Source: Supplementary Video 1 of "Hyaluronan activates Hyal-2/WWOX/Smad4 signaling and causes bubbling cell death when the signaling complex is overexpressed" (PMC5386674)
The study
The authors treat cultured cells with hyaluronan (HA) and test how Hyal-2, WWOX, Smads and p53 interact, where they go and what happens to the cells.

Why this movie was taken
It is one of a set of three-protein FRET recordings. Human prostate cancer DU145 cells were transiently transfected with ECFP-Smad4, EGFP-WWOX and DsRed-monomer-p53, cultured overnight, then given HA (25 μg/ml). ECFP is excited; energy can pass to EGFP and then DsRed when the proteins are close. Single panel, pseudocolour from black/purple (low) to yellow (high); the caption calls it FRETc, the printed bar DeltaF/F. Red and green outlines are regions of interest, both labelled ROI 2. Floating dead cells can give false signal. The clock seems to run to about 1110 min over 75 frames (about 15 min apart); the caption says 20 min. Scale bar 50 µm.

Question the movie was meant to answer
Does the three-protein FRET signal change after HA, and if so when and where?

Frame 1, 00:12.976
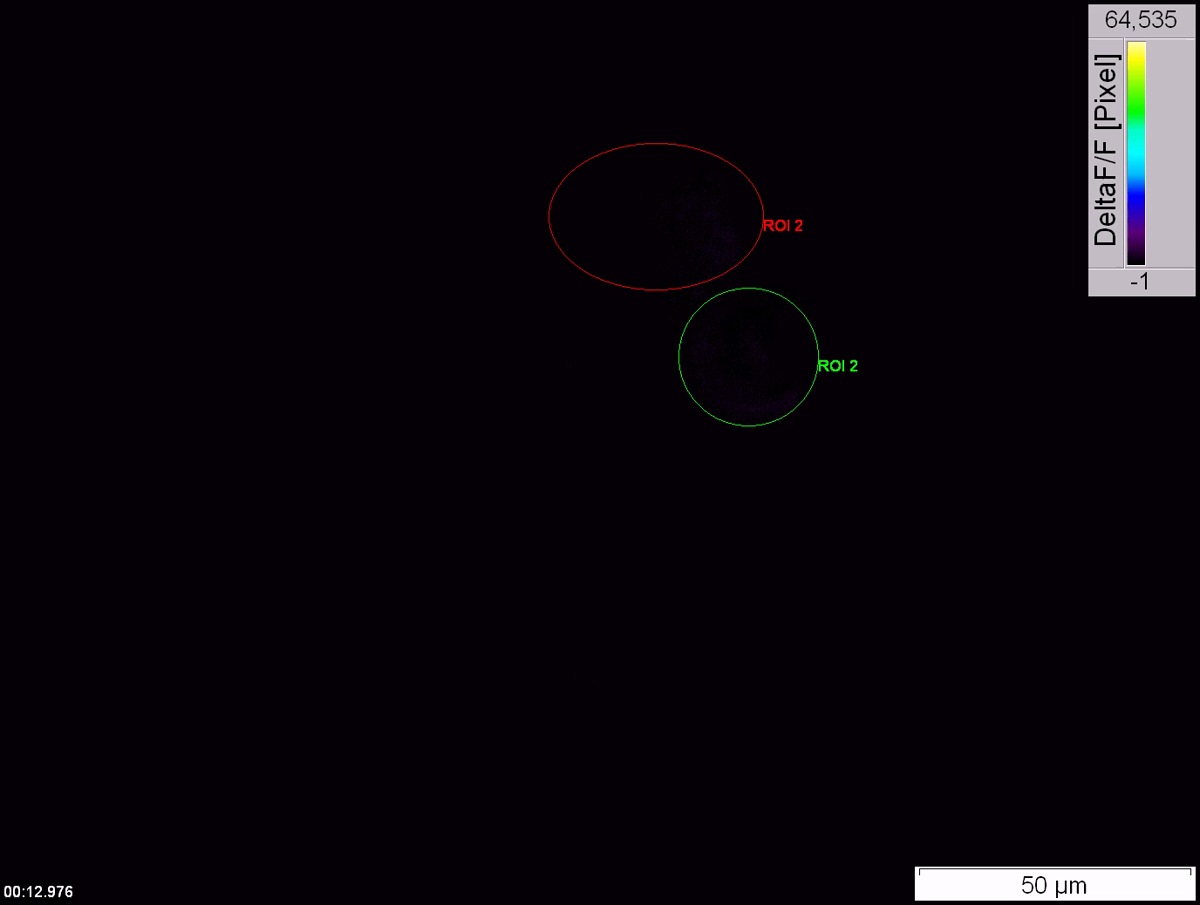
These DU145 prostate cancer cells have been made to carry three tagged proteins: Smad4, which relays TGF-β-family signals to the nucleus; WWOX, an adaptor whose WW domains bind partner proteins; and p53, the stress-responsive transcription factor. DU145 cells' own p53 is mutant, so the introduced copy adds to an altered background. In other work, HA engages Hyal-2 at the cell surface, and Hyal-2 can then associate with WWOX and Smad4 and move with them toward the nucleus (PMC5138198). Hyal-2 carries no tag here, so the experiment asks whether HA brings the other three together. Energy passes from ECFP-Smad4 through EGFP-WWOX to DsRed-p53 only when neighbouring fluorophores lie within roughly 10 nm.

At the start, the cells show almost no three-protein proximity signal. A trace fills part of the round outlined region, slightly stronger along its lower margin, and another lies in the side of the oval region nearest it. The matched bright-field recording shows two touching cells there: a large rounded cell, and a smaller one with dark granules that occupies mainly the near half of the oval. The other cells in the field stay dark, so they were probably not transfected or express little. The proteins may be mostly apart, or their acceptors scarce; a ΔF/F scale would also start near zero even if some complexes already existed.

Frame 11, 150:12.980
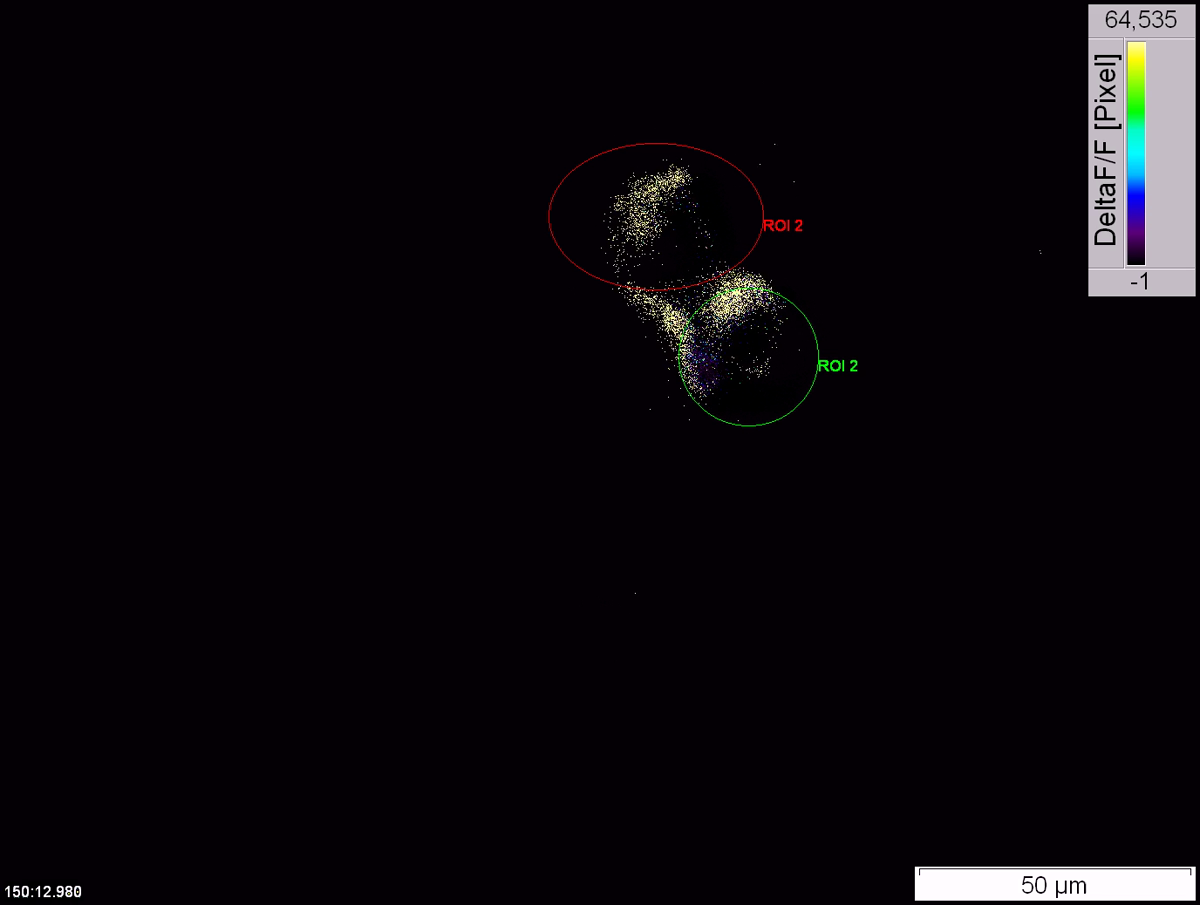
The display now shows a strong three-protein signal in both cells, but its onset is not good evidence that HA brought Smad4, WWOX and p53 together. Signal stays near zero through 30 min and steps up in both cells at 45 min, when thousands of pixels also fall below baseline; this is expected if the first three frames set that baseline. Recordings of this study that, by file order, carry unfused ECFP, EGFP and DsRed, or dominant-negative WWOX, step up at the same frame, although more weakly. By 75 min the signal gathers into a patch on one side of the oval-region cell, a cap on its neighbour and a strand between them; these patterns largely persist to 150 min.

In the matched bright-field recording, the round-region cell starts to bleb at about 45 min and blebs strongly from 75 min, while the blebs themselves stay dark. The oval-region cell's patch lies over granule-rich cytoplasm beside a clear disc, probably its nucleus.

Movement could produce much of the pattern, because cytoplasm entering formerly empty space would score as a huge rise; the whole field also drifts by nearly 4 µm. The companion FRET overlay also brightens by 60 min, so some real gain remains possible. A compact granular body present only at 105 min is probably a floating dead cell or fragment.

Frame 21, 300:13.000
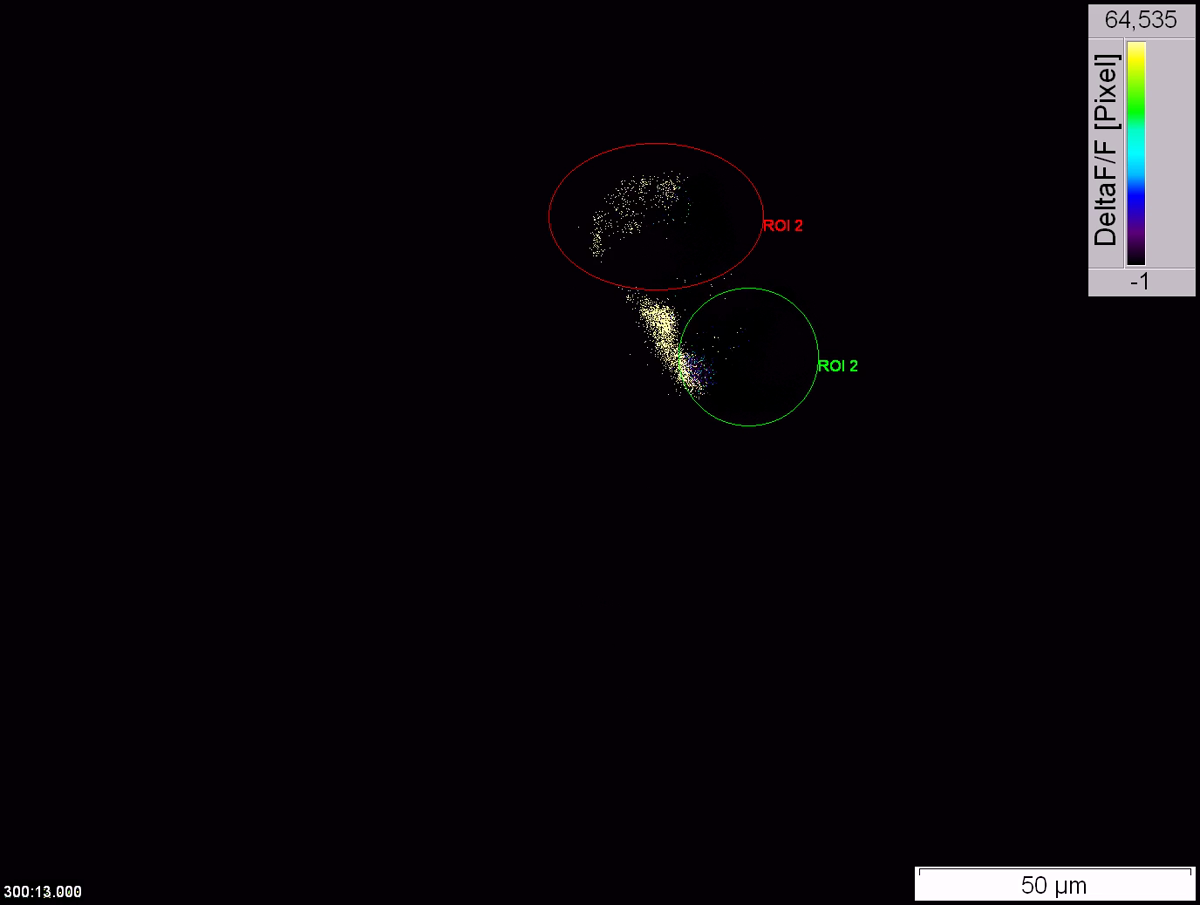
The three-protein signal is now being redistributed more than it is rising. The round-region cell loses its cap: it is sparse by 180 min, partly returns at 195 min, and is almost gone by 300 min. Meanwhile the strand along that cell's flank thickens into a dense band, strongest around 255 min and still bright at 300 min. The band probably belongs to this cell rather than bridging the two; in matched bright field it lies outside the rounded cell body, where the cell may have a thin, flat margin. In the oval-region cell, the patch becomes an arc reaching about 3 µm farther outward, still over granule-rich cytoplasm beside the clear disc that is probably the nucleus. Both cells dim together at 180 and 300 min although the bright-field view stays sharp, so those dips probably reflect fluorescence detection or processing rather than focus or complexes coming apart.

The band's layout strengthens the movement explanation. Its highest values lie mostly outside the round region, while low values lie just inside, where the cell already had signal at the start. Cytoplasm advancing into new space would produce this under a first-frame baseline, and the round-region cell keeps blebbing throughout. Complexes held at the cell edge remain possible.

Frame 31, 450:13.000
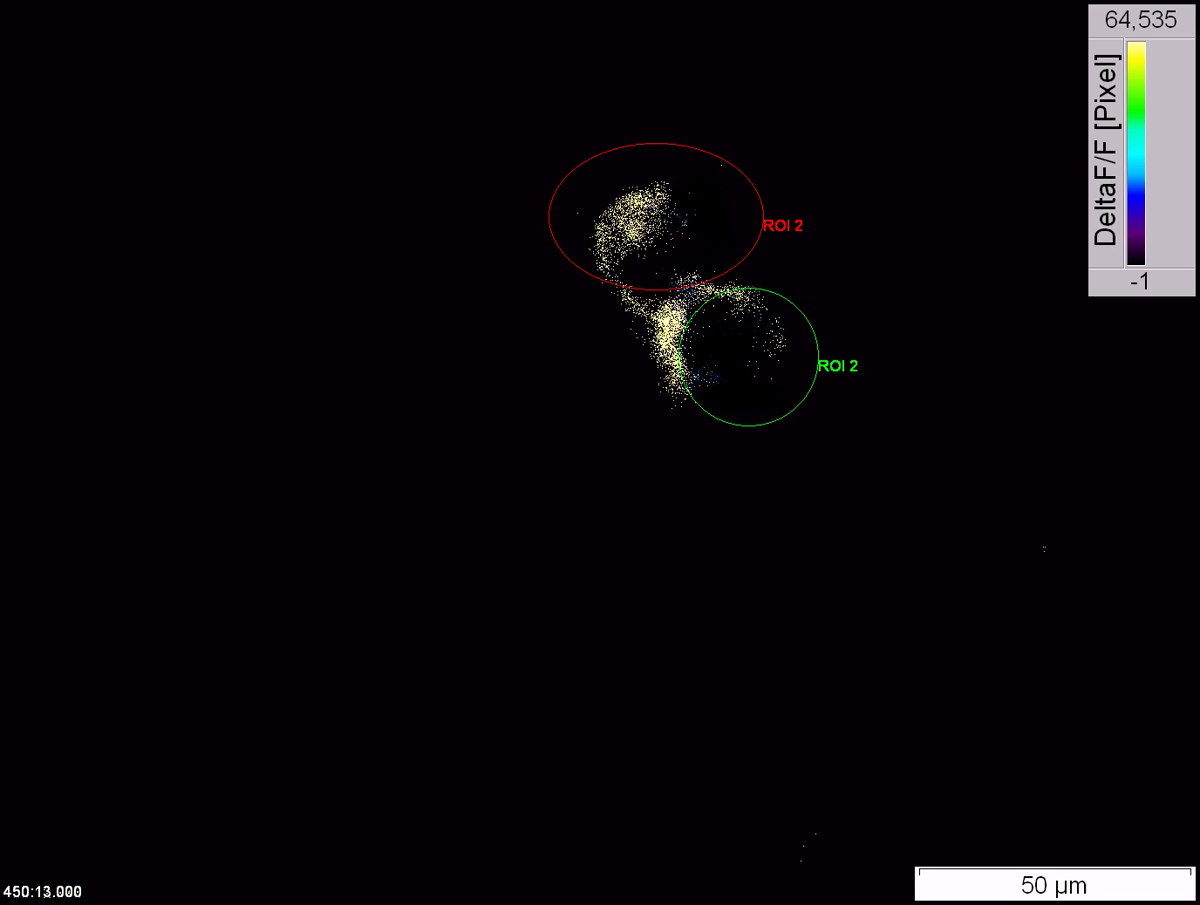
The round-region cell keeps shifting its three-protein signal between two parts of its margin, which looks more like a cell repeatedly changing shape or position than complexes steadily building up. At 330 min the flank band dominates. At 345 min it shortens as a cap appears on the side facing the oval-region cell. The band is dense again at 375 min, the cap and a connecting arc dominate at 405 min, and the band recovers by 450 min while the arc thins. The earlier cap loss was therefore reversible. In matched bright field this rounded cell goes on blebbing and leans toward its neighbour when the cap and arc appear at 405 min.

At 420 min all high signal vanishes from both cells, then returns weakly at 435 and more fully at 450. Both cells are still present, sharp and in place in bright field, so the complexes did not all fall apart; fluorescence detection or processing failed for that frame.

The oval-region cell otherwise keeps a dense patch, slightly more compact at 450 min. It is similarly bright at 345, 375 and 405 min while its neighbour's signal alternates, so a field-wide detection change cannot explain that swing. Shape change and displacement probably can, although local assembly and separation of Smad4, WWOX and p53 remain possible.

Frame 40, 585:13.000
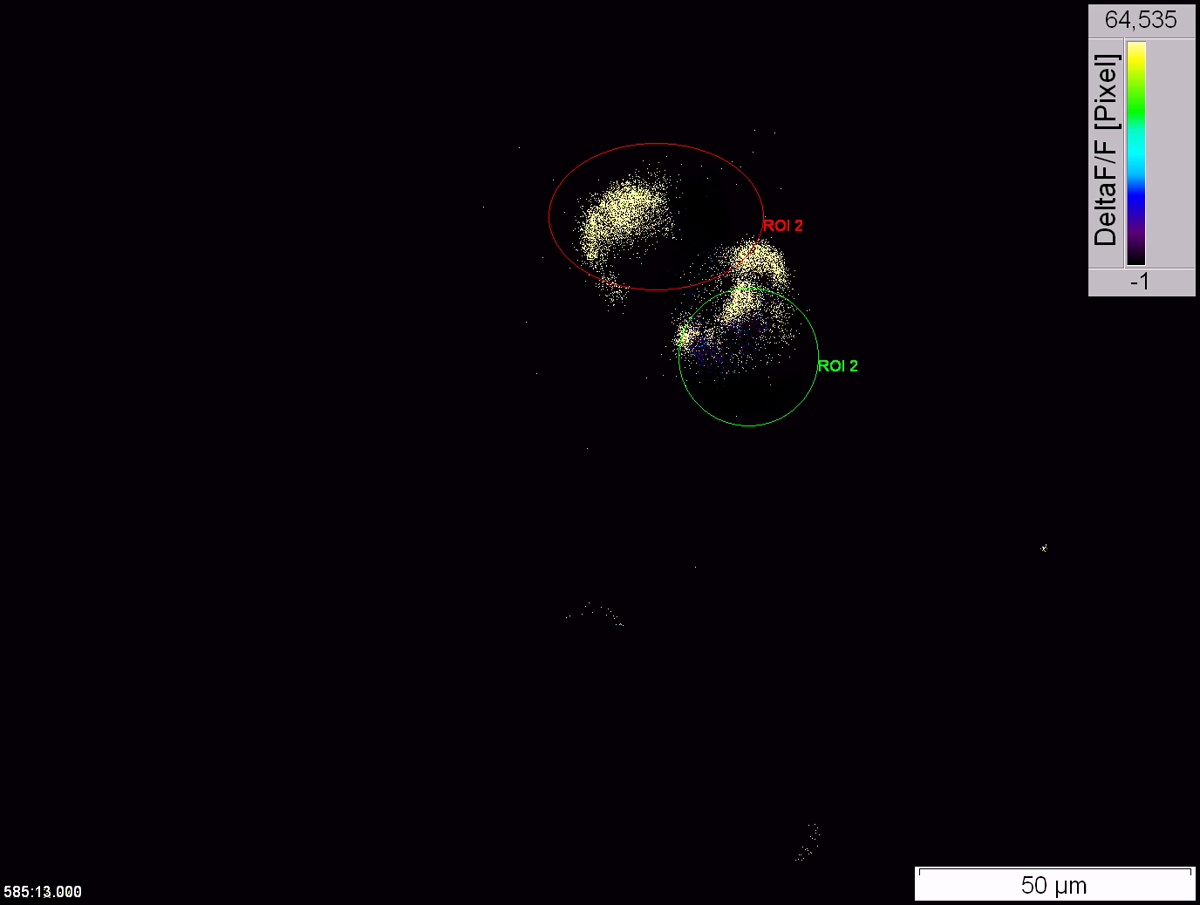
The round-region cell swings toward the oval-region cell: between 540 and 585 min its dense flank band, which had extended into a bright tip, shrinks to a small spot, and strong signal arises on the side facing the oval-region cell, ending as a hook beyond the outline. In matched bright field the cell body moves only about 7–8 µm in this time and elongates toward its neighbour. That is plausible for a rounded carcinoma cell and favours displacement and shape change over local assembly of Smad4, WWOX and p53. At 570 min the signal passes through the cell's starting position, where values are low, as expected if cytoplasm crosses an area with a high baseline. The cell also throws out long, clear protrusions, one at 555 min more than 20 µm long, which carry no three-protein signal; they resemble large blebs.

The oval-region cell stays in place while its patch becomes denser. Both cells nearly vanish at 480 min, recover by 495 and dim again at 510, too synchronously for complexes coming apart and without blurring in bright field. Stray specks and faint distant patches also increase by 570–585 min, so part of the late gain may be detection rather than more complexes.

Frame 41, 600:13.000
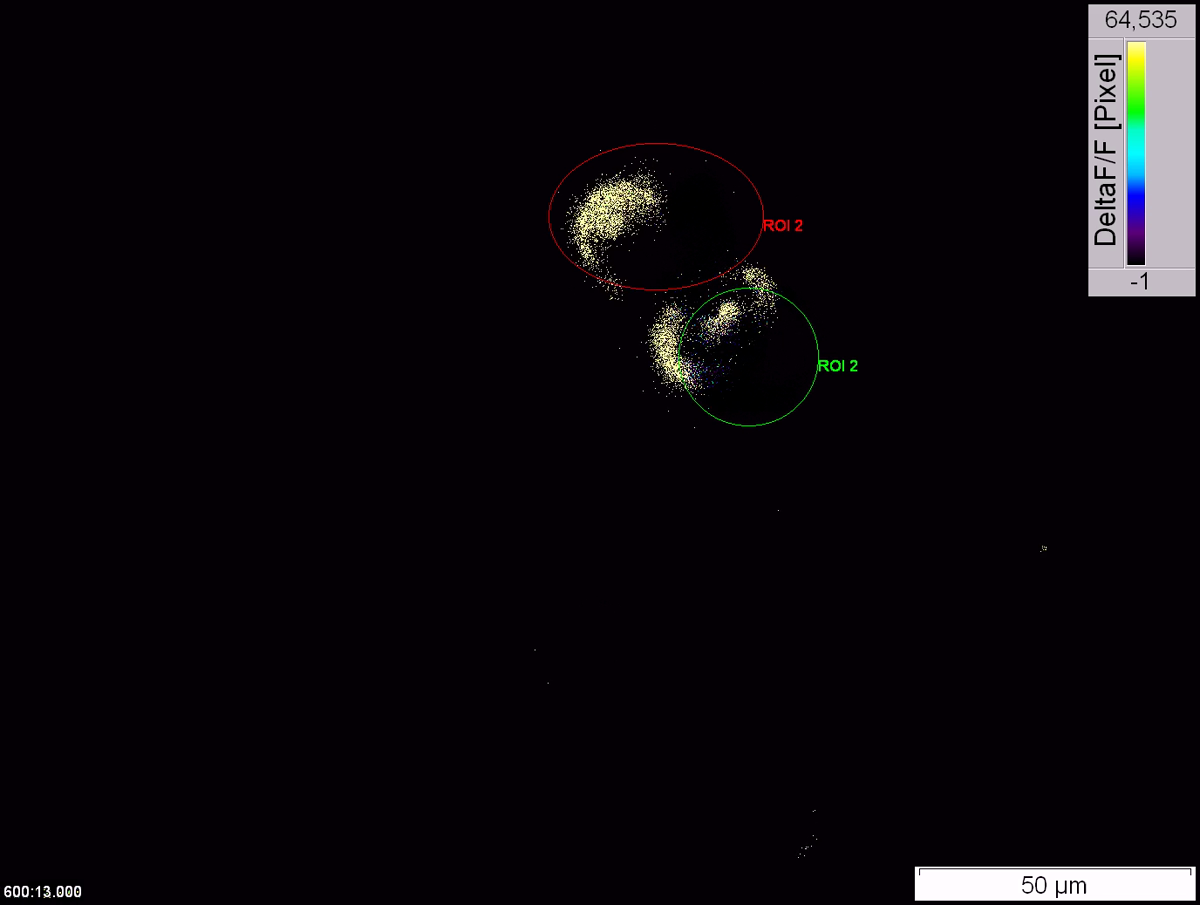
The round-region cell reverses its last swing. Within 15 min, the hook facing the oval-region cell shrinks to a thin remnant and the dense flank band returns, leaving a smaller patch between them. In matched bright field the cell body moves back by roughly 6–7 µm and becomes less elongated. The two bright areas lie over 20 µm apart, so the signal exaggerates the movement: a modest displacement empties one margin and lights the other. Low values again line the band's inner side, where the cell began, so cytoplasm entering new space still explains the pattern better than new Smad4–WWOX–p53 complexes.

The oval-region cell keeps its dense patch, which moves about 2 µm outward. Because stray specks and distant patches fade while this patch holds, its strength is not simply a field-wide detection gain, though cell movement could still produce it.

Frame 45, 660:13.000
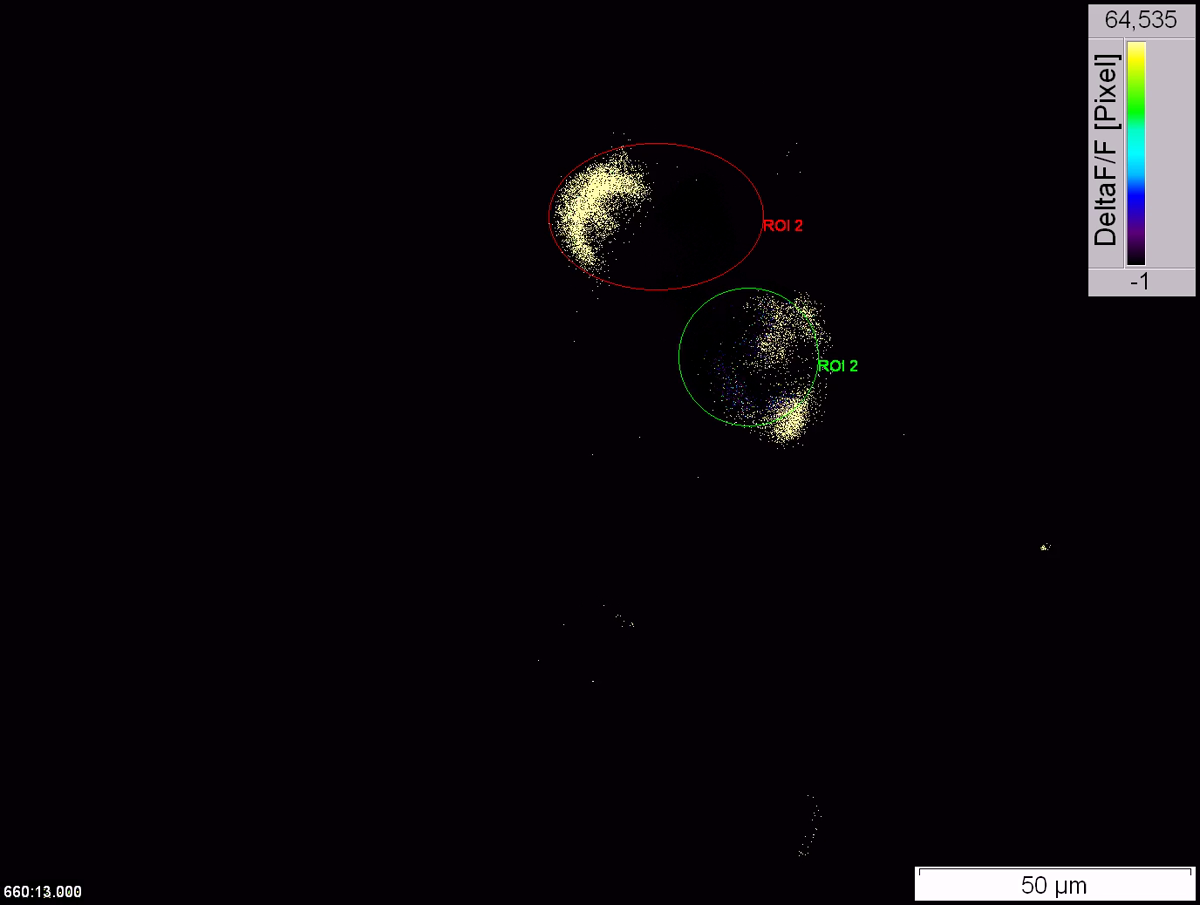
The round-region cell drifts back across its starting position and out the other side, so its signal switches flanks without new complexes having to form there. Its flank band shrinks from 600 to 645 min while low values spread across its original footprint, as expected if cytoplasm reoccupies an area with a high baseline. By 660 min the band and the cap facing the oval-region cell have gone, and a dense patch lies just beyond the opposite margin. In matched bright field the body moves about 5–6 µm from 645 to 660 min, enough to empty one crescent and light the other. Local Smad4–WWOX–p53 assembly remains possible but would have to coincide with that movement.

The oval-region cell pulls away from its neighbour. A clear gap opens between the two in bright field by 630 min, and its granular body looks rounded. Over the same period its three-protein patch grows denser, steps about 3 µm outward and hollows into a crescent, lying over the cytoplasm on the side away from the lost contact. Loss of adhesion and rounding therefore probably shape this crescent, although a real FRET gain could contribute.

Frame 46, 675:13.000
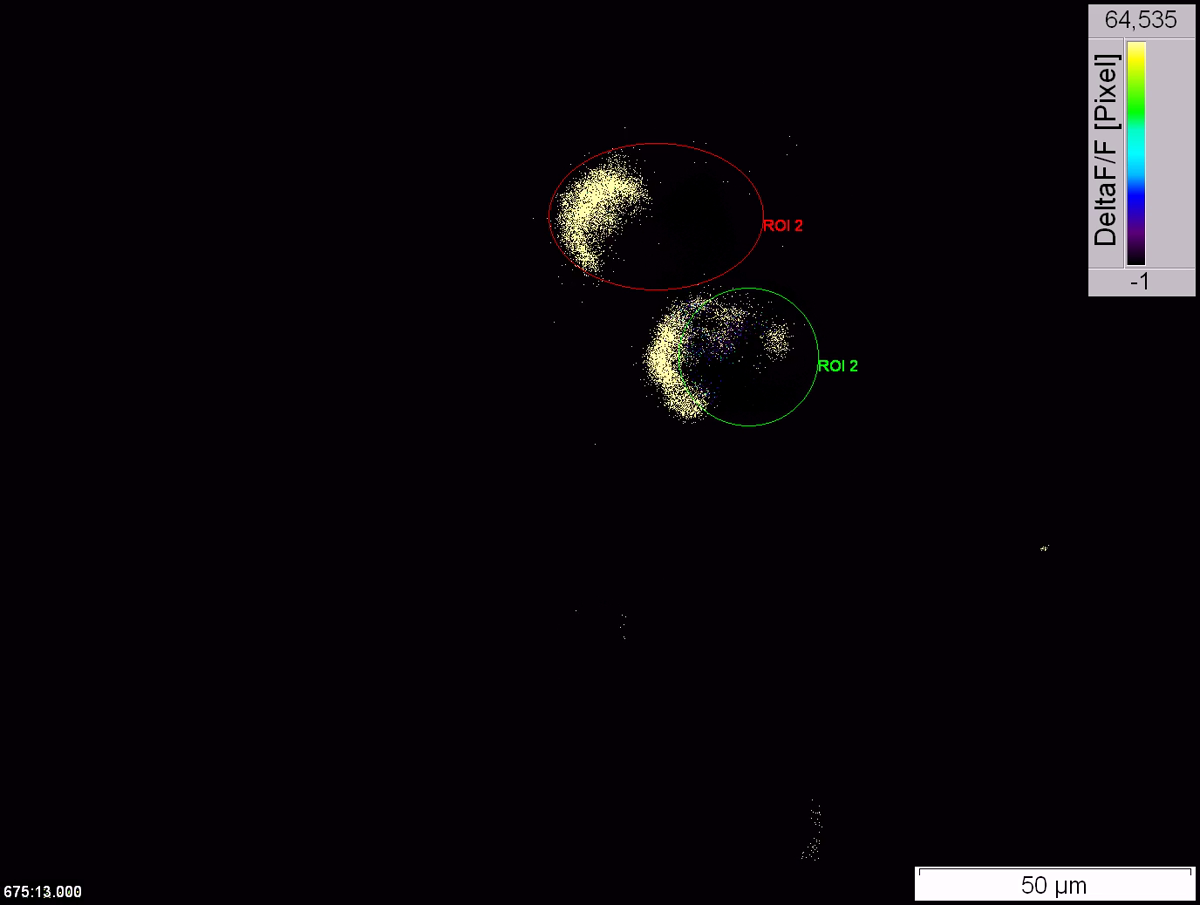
The round-region cell appears to reverse its last shift within 15 min, which again fits a cell rocking or changing shape better than complexes dissolving at one edge and reassembling at the other. The dense patch beyond one margin disappears, and a crescent up to about 6 µm deep appears outside the opposite margin. Its smooth outer curve resembles the edge of a rounded cell displaced that way. Low values line its inner side, as expected where cytoplasm overlaps its original footprint. The displacement needed, roughly 10 µm, is brisk but plausible for a carcinoma cell, especially one loosely attached.

A small patch stays in nearly the same place inside the footprint while the edges swap. It may mark a spot with a low baseline, perhaps a dim part of the cell at the start, rather than a stable cluster of Smad4, WWOX and p53.

The oval-region cell keeps its crescent almost unchanged, so neither stage drift nor a field-wide detection change explains its neighbour's swing.

